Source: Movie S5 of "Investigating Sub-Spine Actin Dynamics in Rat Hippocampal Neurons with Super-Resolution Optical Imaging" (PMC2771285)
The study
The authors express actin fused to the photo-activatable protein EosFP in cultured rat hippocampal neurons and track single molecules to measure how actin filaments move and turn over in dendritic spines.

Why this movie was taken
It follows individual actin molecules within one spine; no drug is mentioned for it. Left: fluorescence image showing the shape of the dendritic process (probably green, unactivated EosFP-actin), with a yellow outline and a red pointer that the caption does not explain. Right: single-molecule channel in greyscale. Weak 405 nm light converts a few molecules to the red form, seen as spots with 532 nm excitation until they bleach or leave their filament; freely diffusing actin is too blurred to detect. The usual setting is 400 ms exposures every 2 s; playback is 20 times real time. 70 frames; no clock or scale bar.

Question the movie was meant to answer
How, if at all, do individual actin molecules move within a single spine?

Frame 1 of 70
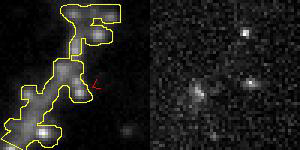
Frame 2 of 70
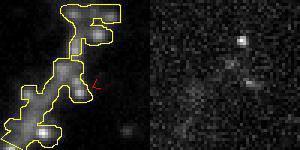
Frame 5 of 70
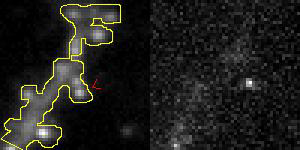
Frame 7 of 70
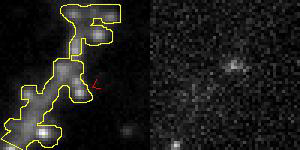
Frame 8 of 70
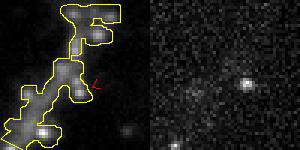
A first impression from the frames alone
The spine richest in total actin shows few lasting molecules, while a dimmer spine is lit almost throughout. The lowest spine head is the brightest in the ensemble actin image, yet after panel offset it gives only weak, brief signals, around frames 10, 17-22, 43-44 and 66. The pointed-out spine, with weaker ensemble signal, is lit in most frames. If conversion and focus were equal, more actin should give more filament-bound detections. The mismatch could mean that actin in the lowest head exchanges faster, or is less filament-bound, so spines on one dendrite differ in turnover and not just in amount. One or two unusually durable emitters in the pointed-out spine could also explain it.

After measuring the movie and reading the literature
Brightest spine shows only brief actin molecules
On one stretch of neuron, the spine head with the brightest total actin showed only brief single-molecule flashes while a dimmer spine was lit almost continuously, but the four other heads measured were just as sparse and the dimmer spine was the one the authors chose to show.

The cause of this contrast cannot be tested here: no second movie of untreated spines, no fixed neurons and no matched-focus ensemble image are available. What follows concerns 6 spine heads on 1 dendrite.

The observation holds. After correcting the panel offset, the head with the brightest ensemble peak (253 against 191) gives 10 detections against 79 in the pointed-out spine. The order holds at 6 of 6 detection thresholds. The longest gap-free runs are 3 and 21 frames at the standard threshold. In equal apertures the total ensemble signal differs little, 3640 against 3326, so this is a mismatch more than a reversal.

The lowest head is not special. None of the 5 heads other than the pointed-out one has a run of 6 frames or more. The pointed-out spine is the outlier, 1 of 6, and the authors displayed it as a spine with two moving molecules. Selection with small numbers is therefore my leading explanation, about 60%.

Several measurements go against it. The distal signal is not one fixed emitter: its position steps from x 32.8 to 31.9 to about 30.9 pixels, with little drift within segments. At least three successive emitters, or one that jumps, are needed, plus a proximal one. If about four lasting emitters are independent, the chance that none falls in the lowest head is about 0.05 before allowing for selection. Outside the pointed spine, detections tend to rise with ensemble brightness at all 4 tile sizes, but significantly at only 1. Diffuse red signal does not follow ensemble brightness significantly over the field, so equal conversion and focus are not established, although near the lowest head the ratios agree.

A real difference in actin turnover remains possible (about 25%). The lowest head's events are short, and several are blurred yet carry the flux of a full molecule, as mobile actin would. Defocus would look similar (about 15%); the compact ensemble spot and the sharp frame 43 argue against gross defocus.

All figures of the source paper were viewed. They pool spines, and tracks under 12 s are dropped, so the comparison is not reported. The nearest paper opened, PMC4736993, already shows by FRAP that actin mobility varies among spines of one dendrite. What is left as new is one selected single-molecule example. Per-spine lifetimes over many unselected heads, with fixed controls, would decide it.

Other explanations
1. Genuine spine difference in turnover or bound fraction: about 25%. FOR: at least three successive lasting emitters near one place in the pointed-out spine would suit a stable filament site; 10 of 10 lowest-head detections belong to runs of 3 frames or fewer, several blurred at full flux, as mobile actin would be. Median red over ensemble (12.4/124) is like bottom-left (11.0/119), left spine (9.6/90) and two shaft regions (11.5/111, 11.5/88), so conversion there is not evidently deficient; the two upper heads are lower (5.3/106, 3.3/78). AGAINST: the 4 other unselected heads also lack lasting molecules, so nothing singles out the lowest head; one dendrite only.

2. Focus or height hides molecules in the lowest head: about 15%. FOR: 4 of its events are broad, which defocus also gives; upper heads have low diffuse signal, so focus or light may vary over the field. AGAINST: the head is compact in the ensemble (sigma 1.14 px), frame 43 is sharp, and a sharp 5-frame molecule appears in the nearby bottom-left head. Focus of the ensemble image is unknown.

3. One slow-bleaching, blinking molecule or aggregate making the whole distal signal: part of the committed explanation but now disfavoured by the position steps. 56 detections from one molecule has probability about 0.01 at 24.6 s bleaching and 0.0001 at 12.5 s.

4. Misregistration: under 2%.

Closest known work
Nearest opened: PMC4736993 (passages), FRAP of GFP-actin in rat hippocampal spines. Same: mobile fraction varies spine by spine, even on one dendrite. Differs: ensemble FRAP; smaller spines recover faster, larger ones tend to be slower with higher mobile fraction. What is left as new is only a single-molecule example, in one dendrite, in which lasting molecules do not follow ensemble brightness.

PMC4122166 (passages): individual spines vary in recovery time (17 +/- 10 s); cites the stable pool as correlated with spine size (Honkura 2008, not opened), which would run opposite to this example if brightness tracks size.

PMC2771285 (source, opened): pooled lifetimes.

PMC7536177 (not opened, search summary only): mEos3.2 blinking over several seconds; a lead.
PMC3022016 (not opened, search summary only): photoconvertible actin probe in spines; a lead.

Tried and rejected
Misregistration: rejected. Repeated frames: none. Ensemble clipping: one pixel. Detection threshold as the cause: rejected, contrast holds at 6 of 6 thresholds. Distal signal as one fixed blinking emitter: disfavoured by position steps, against my first reading. Ensemble scaling as strong evidence: withdrawn, significant at 1 of 4 tile sizes. Ensemble against median diffuse red by tile: not significant (rho 0.27, p=0.15), so equal conversion over the whole field is not established. Lamellipodium positive control: rho 0.55 over 77 tiles, but panel registration there was not checked and its ensemble may be summed activated signal. Repeat in untreated spines: impossible with the deposited files.

